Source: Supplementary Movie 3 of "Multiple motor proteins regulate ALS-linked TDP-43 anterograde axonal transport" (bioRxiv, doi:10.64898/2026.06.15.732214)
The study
The authors grow human neurons from H9 embryonic stem cell-derived neural stem cells and film GFP-tagged proteins in their axons. They compare the RNA-binding protein TDP-43 with three reference cargoes: Rab5, synaptophysin (SYP) and APP.

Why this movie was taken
It is the example for SYP, a synaptic vesicle protein. Neurons were transfected with a synaptophysin-GFP plasmid 48 h before imaging at day 40 in culture. It is a single-panel confocal recording (63x oil objective) of one projection; the only signal is GFP, apparently shown in false colour from dark blue (dim) to green-yellow (bright), though the colour scale is not explained. The Methods say movies were oriented with the cell body on the left and the axon terminal on the right. 240 frames at 4 frames per second, 60 s in all. The red scale bar is 10 µm according to the file name.

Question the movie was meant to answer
Do the SYP-GFP particles move along the axon, and if so in which direction, how fast and how continuously?

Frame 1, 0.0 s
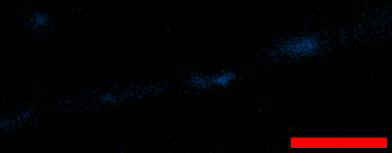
This human neuron has an axon that must be supplied with presynaptic membrane from the cell body. Synaptophysin spans the membrane of synaptic vesicles. Work in other neurons shows that it leaves the Golgi in small precursor carriers, which the kinesin-3 motors KIF1A and KIF1Bβ haul along microtubules toward the terminal [PMC10959120]; in human neurons the fastest reach about 4 µm/s [PMC12871302]. Dynein can pull them back, and carriers commonly pause or reverse, so synaptophysin provides a reference for fast, membrane-bound transport against which TDP-43 can be compared.

At the start, the axon holds its synaptophysin-GFP unevenly. One accumulation a few micrometres long lies in the distal part of the filmed segment and a pair about 2.5 µm apart lies about 10 µm nearer the cell body, with weaker signal between the pair and the proximal end and only a trace beyond the distal accumulation. These patches are far larger than a single vesicle, so each probably contains several carriers, perhaps paused together or gathered in a varicosity, though blur from faint signal or motion could also widen them. A separate spot off the axon's line may belong to another process. One frame cannot distinguish moving from parked cargo; displacement along the axon over the coming seconds will.

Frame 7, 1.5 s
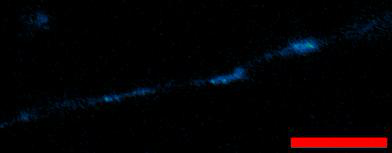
The axon now shows some synaptophysin cargo heading toward the terminal while neighbouring cargo stays put. The proximal pair draws into one patch, from which a compact bright spot emerges by 1.0 s and advances distally. If the smaller, dimmer knob at its leading edge at 1.5 s is the same carrier, it covered just over 2 µm in 0.75 s, roughly 3 µm/s. That is fast, but within the range reported for kinesin-3-driven vesicle precursors, so KIF1A is a plausible motor. Dimmer signal trails behind it, perhaps slower carriers that did not follow.

The distal accumulation and the patch nearest the cell body hold position, so they are probably paused or docked carriers. By 1.5 s the whole axon looks sharper and brighter at once, which points to a focus shift rather than synaptophysin arriving; the spot's flare and fade may also be partly focus. The distal accumulation looks narrower, so blur had indeed widened it earlier.

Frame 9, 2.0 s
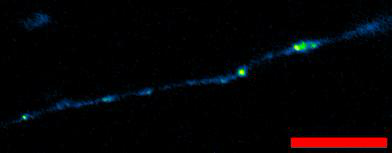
The leading synaptophysin carrier ends its run at the axon's bend and slows. It had advanced in successive steps of about 0.6–0.9 µm per quarter second up to 1.5 s, and it adds only about 0.5 µm by 2.0 s, for roughly 2.7 µm since 0.75 s. This unbroken series of positions makes one moving carrier likelier than a resident coming into focus at the bend, although better focus adds to its brightness. The early speed of nearly 3 µm/s suits kinesin-3, since synaptophysin carriers in other human neurons reach about 4 µm/s [PMC12871302].

The rest of the visible synaptophysin is parked. The distal accumulation resolves into two or three puncta within an unchanged length, supporting a cluster of carriers, perhaps tethered in a varicosity. The spot nearest the cell body also sharpens in place. Because these separate sites brighten together, better focus explains this more simply than new delivery.

Just proximal to the bend, the patch from which the carrier came dims and stretches into a thinner streak. It probably holds carriers left behind, but no single one can be followed.

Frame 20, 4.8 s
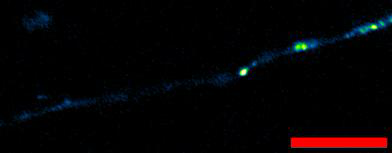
The synaptophysin carrier at the axon's bend behaves like motor-driven cargo that reverses and pauses. It slips about 0.7 µm toward the cell body by 2.5 s, holds until 4.3 s, then jumps about 0.9 µm distally by 4.8 s, ending close to its 2.0 s position. The distal accumulation stays fixed, so drift of the whole axon cannot explain this. Alternating dynein and kinesin pulling, or a tether recoiling, could. A fainter punctum just ahead moves roughly 1 µm toward the terminal between 3.0 and 3.8 s, then nearly stops, possibly a separate small carrier.

Beyond the distal accumulation, the axon holds another synaptophysin cluster, which sharpens from haze into several puncta without moving along. Meanwhile the proximal axon blurs and loses its puncta. Such opposite changes fit focus shifting along a tilted axon better than cargo transfer, since no carrier is seen crossing between them. Near the cell body, a faint spot beside the axon, about 2.7 µm proximal to a small knob on the shaft, may be the tip of a thin side process.

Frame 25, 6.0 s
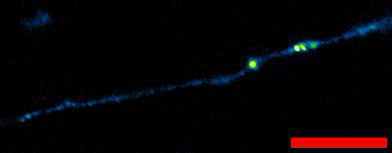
The bright synaptophysin carrier at the axon's bend now gains ground toward the terminal, moving about 1.2 µm distally by 6.0 s, or roughly 1 µm/s on average. It advances in forward jumps of about 0.4–0.7 µm, separated by slips back of about 0.2 µm at 5.3 and 5.8 s, which are near the limit of what can be trusted. The distal cluster holds its place, so drift is not the cause. Net progress beyond the 4.8 s position weakens the recoiling-tether idea and favours kinesin pulling, probably KIF1A, interrupted by pauses or brief dynein pulls. The carrier reaches where the fainter punctum sat, which can no longer be resolved; they may overlap or have joined.

The distal cluster resolves a third punctum at its far end without moving along the axon. The proximal axon sharpens while the most distal cluster blurs, reversing the earlier change and supporting shifting focus over cargo transfer.

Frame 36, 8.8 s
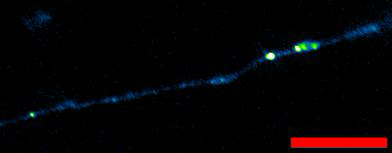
The bright synaptophysin carrier leaves the axon's bend in a stop-and-go run, as though kinesin wins overall but keeps being interrupted. It gains about 2 µm toward the terminal in 2.75 s, averaging 0.7 µm/s. Nearly all the progress comes in bursts: about 0.5 µm by 6.5 s, a halt, about 1 µm by 7.5 s, a slip back of roughly 0.7 µm by 8.3 s, then about 1.3 µm by 8.8 s. The longer bursts exceed 2 µm/s, which suits KIF1A, and the slip, too large to be measurement error, is probably a dynein pull or brief motor detachment and recoil.

The carrier stretches along the axon at 7.5 s and becomes compact again by 8.8 s, which could reflect motion during exposure or two joined carriers.

The distal cluster stays put, now about 3 µm ahead, so its carriers still look tethered or paused. The spot nearest the cell body creeps at most 0.4 µm distally while its trailing neighbour fades.

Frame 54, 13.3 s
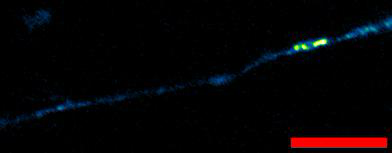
The synaptophysin carrier reaches the distal cluster and travels through it, so the tracks there are not blocked for a moving carrier. It starts slowly, gaining only about 0.4 µm by 9.5 s, then closes on the cluster at about 1.4 µm/s and merges with its nearest punctum by 11.0 s. It hesitates at the near edge until 11.8 s, then brightens each part of the cluster in turn and gains nearly 3 µm by 13.3 s, close to 2 µm/s. The strongest signal then lies about 0.7–1 µm beyond the old far edge. The two nearer puncta reappear at their former positions, which argues against fusion with them.

The carrier covered over 5 µm, averaging about 1.2 µm/s with no clear reversal, consistent with kinesin-3 dominating. Because the signals overlapped, it could instead have stopped inside and a resident moved ahead, but its stepwise passage makes that less likely. It is now elongated, which could reflect fast motion during exposure or two carriers travelling together.

Nearest the cell body, a small punctum keeps creeping distally, about 0.7 µm over this interval. Its speed, under 0.2 µm/s, is far below a motor's free run, so it is probably dragged slowly or pulled only intermittently.

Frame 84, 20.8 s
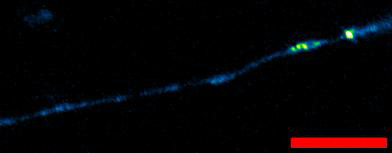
Synaptophysin cargo leaves the distal cluster toward the terminal, then stalls at the entrance to the most distal cluster. It advances about 1.7 µm by 14.6 s (about 1.3 µm/s), slips back about 0.4 µm, and gains another 1.3 µm by 17.1 s. It then creeps about 0.4 µm and barely moves from 18.3 s onward. The stop-and-go run again fits kinesin pulling, perhaps briefly opposed by dynein.

The elongated cargo departs nearly whole and becomes compact, carrying about as much synaptophysin signal as the carrier that arrived, while the cluster keeps about its original amount. That supports one carrier, or a pair travelling together, passing through rather than swapping places with a resident. The two nearer puncta stay parked and a dim third one remains at the far end.

The cargo stops where a small punctum sat just ahead, visible at 17.1 s but unresolved from 18.3 s. It may have met a docked carrier, switched off its motors or been tethered; overlap cannot show fusion.

The small punctum nearest the cell body wavers but ends about 0.5 µm further distal, continuing its slow creep.

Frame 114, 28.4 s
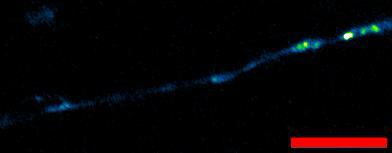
The brightest synaptophysin cargo stays parked at the entrance to the most distal cluster. Over 7.6 s it only wavers by up to about 0.4 µm, with no net progress, while the cluster behind it holds position. Its halt, including the earlier stall from 18.3 s, now lasts about 10 s, far longer than the pauses during its run. That favours docking, a tether or inactive motors over a brief kinesin–dynein standoff. By 28.4 s it is elongated along the axon, as expected if it overlaps the small punctum it met, though fusion remains unproven.

Ahead of it, the most distal cluster resolves into two puncta about 1.5 and 2.7 µm away. The nearer holds its place from 25.9 s and the farther shifts only about 0.2 µm after 27.1 s, so residents coming into focus are likelier than new arrivals; meanwhile the proximal axon blurs.

Near the cell body, the slowly creeping punctum gains about 0.5 µm by 24 s and then stops about 2 µm short of the knob on the shaft. Since about 4 s it has covered roughly 2.5 µm at 0.13 µm/s while that knob kept its place, so drift is not the cause; frequent pauses or slow drag could be. The side process joins the axon at the knob and again shows its tip about 2.7 µm toward the cell body, as at 4.8 s; it may be a filopodium or crossing neurite.

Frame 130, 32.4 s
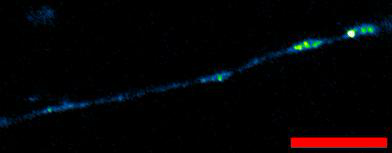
The brightest synaptophysin cargo remains stalled at the entrance to the most distal cluster, now for about 14 s since 18.3 s. It edges about 0.4 µm distally by 30.4 s and then stays within 0.1 µm, changing from elongated to round. Such confinement strengthens the case for a tether or inactive motors; the rounding could mean that its overlapping parts drew together, but does not prove fusion.

Ahead of it, the farther resident of the most distal cluster creeps about 0.6 µm toward the cell body, halving its gap to the nearer, which stays put. Drift of the axon cannot explain this. Weak dynein pulling or tethered jiggling could, as could unresolved puncta changing in relative brightness as this resident dims. A spot beyond it at 29.1 s fades by 29.6 s, too briefly to call a passing carrier.

From 31.1 s the distal cluster, the bend and the proximal axon sharpen together, so the puncta reappearing there are probably parked residents returning to focus.

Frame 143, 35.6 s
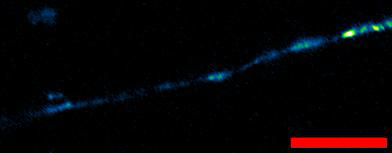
Near the cell body, the side process abruptly changes shape while transported cargo elsewhere stays put. The synaptophysin spot at its tip lay about 3 µm proximal to the base until 33.4 s, then moves about 1.7 µm toward the base by 34.4 s and holds there to 35.6 s. The base and the shaft punctum beneath it do not follow, so drift is excluded. The jump is faster than gradual actin-driven shortening would probably be; a tip losing its hold and recoiling, or a carrier travelling back inside the process, could explain it.

The brightest synaptophysin cargo stays stalled, now for about 17 s, slipping back only about 0.2 µm and elongating again by 35.6 s. That reversal weakens the idea that its overlapping parts had drawn together for good, and suits one or more carriers jostling in place on a tether.

In the most distal cluster, the farther resident brightens and shifts about 0.4 µm toward the terminal by 34.1 s, then wavers to about 0.55 µm, while the nearer holds still. This out-and-back movement fits a loosely tethered carrier or weak alternating motor pulls better than sustained dynein transport. By 35.6 s more puncta resolve beyond it while the distal cluster blurs in place, probably as focus tilts toward the terminal end.

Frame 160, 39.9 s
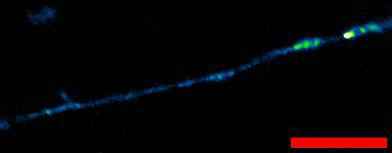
Near the cell body, the axon's side process continues to shorten or swing upright. Its bright tip shifts about another 1.2 µm toward its base, mostly before 38.4 s, leaving a short upright projection. The process joins the axon and does not continue across it, favouring a short filopodium or nascent branch over a crossing neurite. Actin remodelling or loss of adhesion at the tip could drive this, though a synaptophysin carrier moving back along the process could contribute.

Synaptophysin on the shaft beneath it shows no convincing run. A punctum at the process base brightens at 38.7 s and dims by 39.4 s, and one about 1.7 µm nearer the cell body stands out at 39.9 s. Both are already visible together at 38.7 s, and the proximal site has held a punctum since about 24 s, so two parked residents changing in brightness explain this better than dynein carrying one between them.

The brightest cargo remains stalled, now for over 21 s, within about 0.2 µm. The distal cluster blurs and resharpens in place, again from focus.

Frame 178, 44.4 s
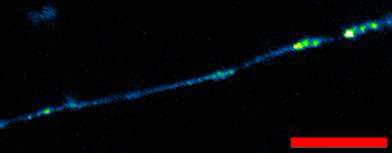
Small amounts of synaptophysin near the cell body make short shuttles while most of it stays parked. A punctum at the side-process base brightens, sits about 1 µm further distal at 41.4 s, then lies about 0.6 µm back by 42.2 s and fades. Nearest the cell body, another small punctum probably advances about 1.1 µm between 42.4 and 43.9 s and stops. Its speed of about 0.7 µm/s suits kinesin, although it flickers, so two neighbouring residents alternating in brightness cannot be excluded.

At 44.4 s a bright punctum stands out about 2.7 µm nearer the cell body than the process base. A dimmer punctum has stayed at that site throughout the interval, so this is a resident brightening, perhaps with a close neighbour drawn up to it, rather than cargo brought from the base by dynein.

The side process keeps shortening and swinging upright, consistent with slow retraction.

The brightest cargo stays within about 0.4 µm, now stalled for 26 s, and both residents ahead hold position, supporting stable tethering. The bend and distal cluster brighten and dim without any carrier clearly leaving.

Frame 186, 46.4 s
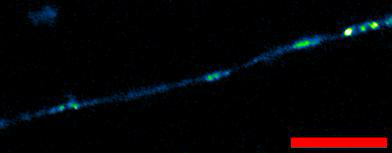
A synaptophysin punctum near the cell body resumes movement toward the terminal. It creeps about 0.5 µm distally by 45.9 s; its site then dims, and by 46.4 s a bright punctum lies about 1 µm further on, roughly 1.4 µm short of the side-process base. One kinesin run of about 2 µm/s would link them. A dim punctum remains at the old site, so a neighbour was probably left behind. The bright spot at the base was already forming at 45.9 s, before the punctum left, so it is probably a resident.

On the shaft between the bend and the side process, two faint puncta in succession may run toward the cell body from 44.2 s, each covering 2–3 µm within about 1 s. Such speeds are reached by fast dynein-driven synaptophysin carriers in other human neurons [PMC12871302]. They are dim and the shaft blurs meanwhile, so a moving zone of focus could mimic them.

The brightest cargo stretches about 0.4 µm toward the cell body at 45.2 s, then recoils and rounds up. After 28 s without net progress, this elastic-looking behaviour fits a tether, perhaps tugged by dynein. The two residents ahead hold still, and the distal cluster blurs in place, probably through focus.

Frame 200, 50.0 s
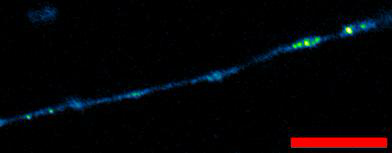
A synaptophysin carrier near the cell body probably completes a short run toward the terminal. The punctum proximal to the side process moves about 0.6 µm by 46.9 s, slows, and merges with the resident at the process base by 48.2 s. That is roughly 1.2 µm in 1.8 s, or 0.7 µm/s, plausible for kinesin, and it supports shuttling onto this site.

From 48.7 s two puncta sharpen about 2.5 and 5 µm nearer the cell body, where they stay. Both sites held dimmer puncta before, and the proximal axon sharpens at the same moment, so parked residents returning to focus are likelier than dynein-driven departures. The base keeps diffuse synaptophysin and shows a compact spot again at 49.7 s before blurring. About 6 µm beyond it, a patch on the mid-shaft also resolves without a visible arrival. The side process is now a stub, consistent with further retraction.

The brightest cargo stays within about 0.3 µm, stalled for almost 32 s. Of the residents ahead, the nearer holds still; the farther fades as the terminal end blurs, without a visible departure. The distal cluster resolves more puncta in place.

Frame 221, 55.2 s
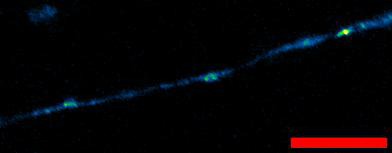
Most synaptophysin stays tethered or parked, but the punctum nearest the cell body probably makes a short retrograde run. It holds still until 52.0 s, moves about 0.7 µm toward the cell body by 53.0 s, and appears another 0.6 µm along by 53.2 s, where it dims. That averages about 1 µm/s, plausible for dynein, though the last step may end on a faint resident. Its neighbour about 2.3 µm further distal shifts only about 0.2 µm, so sliding of the axon cannot account for the whole move.

Some sliding or flexing is likely, however. The side-process base, the mid-shaft patch and the patch at the bend all shift about 0.2–0.6 µm toward the cell body between about 51 and 52.5 s, while the distal cluster stays put. Small steps in this stretch therefore deserve caution. Synaptophysin at the process base brightens by 55.2 s; a faint punctum just distal at 54.2 s could have arrived by dynein, but a refocused resident is likelier.

The brightest cargo, now stalled for about 37 s, slips only about 0.3 µm toward the cell body and extends a short tail that way by 55.2 s. This resembles its stretch at 45.2 s, as if dynein tugs on a held carrier, although an underlying punctum coming into focus could also form the tail. The nearer resident ahead fades and returns at the same site by 53.5 s, so it never left. The distal cluster fades in place through blur.

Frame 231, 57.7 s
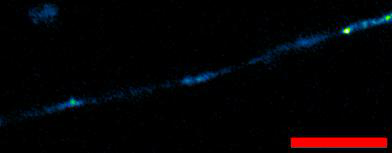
At the axon's bend, a group of synaptophysin carriers that had long looked parked now moves toward the cell body, the clearest net retrograde movement so far. Its leading punctum gains about 2 µm in 2.5 s, roughly 0.8 µm/s and fastest between 55.7 and 57.2 s, while a second appears to follow only about half as far. The patch's rear edge moves back as well. The side-process base and the brightest cargo hold their places, so whole-axon drift cannot explain this. Dynein pulling released carriers is plausible and would account for the widening gap; a varicosity sliding or stretching locally remains possible, and fading signal makes the puncta's identities uncertain.

The brightest cargo, now stalled for over 39 s, loses its short tail and becomes compact, again like a tethered carrier that recoils. Beyond it, several puncta brighten near fixed sites, including one at the edge of view from 56.0 s. Meanwhile the proximal axon and distal cluster blur, so refocused residents are likelier than deliveries.

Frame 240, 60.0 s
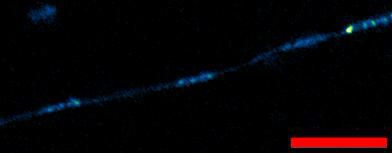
Synaptophysin at the axon's bend largely stops moving toward the cell body. Through a brief blur the patch's leading edge extends about 1 µm further by 59.2 s, then draws back; three puncta resolve at 60.0 s, the foremost only about 0.7 µm beyond its 57.7 s position. The rear now holds place, so the patch has lengthened rather than left as a unit; a short dynein pull on its front, or local stretching of the axon, fits.

Near the terminal, no run can be established. A punctum near the edge of view at 58.7 s dims and one about 1.5 µm closer to the cell body brightens by 59.5–59.7 s, but that site already held a resident before 58.7 s and the edge punctum is visible again at 59.7 s. Refocused residents explain this better than dynein transport. The resident just ahead of the brightest cargo stays fixed. The brightest cargo shifts only about 0.3 µm distally, so its stall has lasted nearly 42 s without release.

Over the minute, this axon carries synaptophysin in stop-and-go bursts that average about 1 µm/s. The clearest is anterograde, with shorter, less certain retrograde moves, while most cargo stays parked.

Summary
In this axon, most synaptophysin sits in clusters along the shaft, while motors move a minority of carriers in bursts. At 0 s the axon is out of focus, so early brightening partly reflects refocusing. A bright carrier runs about 2.7 µm to the bend between 0.75 and 2.0 s, slips back and waits until 4.3 s, then advances about 12.5 µm toward the terminal by 18.3 s. It starts, pauses and slips back, as expected if kinesin-3, probably KIF1A or KIF1Bβ, dominates over dynein or brief detachment. Between 11 and 13.3 s it passes through the distal cluster, whose nearer puncta stay put. It then stalls at the entrance to the most distal cluster for nearly 42 s, wavering and stretching as if tethered. Near the cell body, a small punctum creeps about 2.5 µm distally over 20 s and parks by 24 s. Later, puncta make short, uncertain shifts around a side process whose tip draws in from about 33 s until only a stub remains by 50 s. Short moves toward the cell body come late: a punctum nearest the cell body at 52–53 s, and part of the patch at the bend from 55.2 s, which largely stops by 60.0 s.

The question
The movie answers partly. Synaptophysin particles do move: the bright carrier runs toward the terminal from 4.3 to 18.3 s, averaging roughly 0.9 µm/s, with bursts above 2 µm/s and nearly 3 µm/s in its first run. Its displacement between the 6.0 and 32.4 s frames, past fixed clusters, rules out drift. It is discontinuous, with halts, slips of up to 0.7 µm and then a long stall. It overlaps the distal cluster for about 2 s, but it leaves with about the signal it brought, so it is probably one carrier throughout. Retrograde movement is less certain; the best case is the bend at 55.2–57.7 s, about 0.8 µm/s at its front. Most puncta stay within about 0.5 µm. No motor is labelled, and speed does not identify one: human neurons lacking KIF1A still move synaptophysin carriers about as fast [PMC12871302]. One axon with shifting focus cannot give population speeds or directional fractions.

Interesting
The carrier passes one synaptophysin cluster but stops at the next. In other neurons, sites where synaptic vesicle carriers pause are preferred sites of synapse formation, and some carriers pass while others pause [PMC3103415], so the second site may be a forming presynapse that captures carriers. I am fairly confident of the stall, but not of capture or fusion. Co-imaging bassoon and microtubule ends, with photoactivated synaptophysin to follow one carrier, would test this.

The stalled carrier stretches toward the cell body and recoils at about 45 s, and forms and loses a tail at 55–58 s. Dynein may tug on a tethered carrier; confidence is low because neighbouring puncta could mimic this. Faster volumetric imaging with acute dynein or actin inhibition would help.

One punctum creeps at about 0.13 µm/s beside a fixed side-process base, then parks about 2 µm short of it, and synaptophysin repeatedly brightens at that base as the process shortens. The creep may be slow drag or a carrier that is mostly paused; the base may be an actin-rich or microtubule-poor trap, or a retracting branch returning cargo. The creep and shortening are moderately certain (6.0, 13.3, 32.4 and 46.4 s frames), though swinging or focus may contribute; trapping is speculative. Imaging labelled actin, microtubules and membrane in three dimensions would test it.

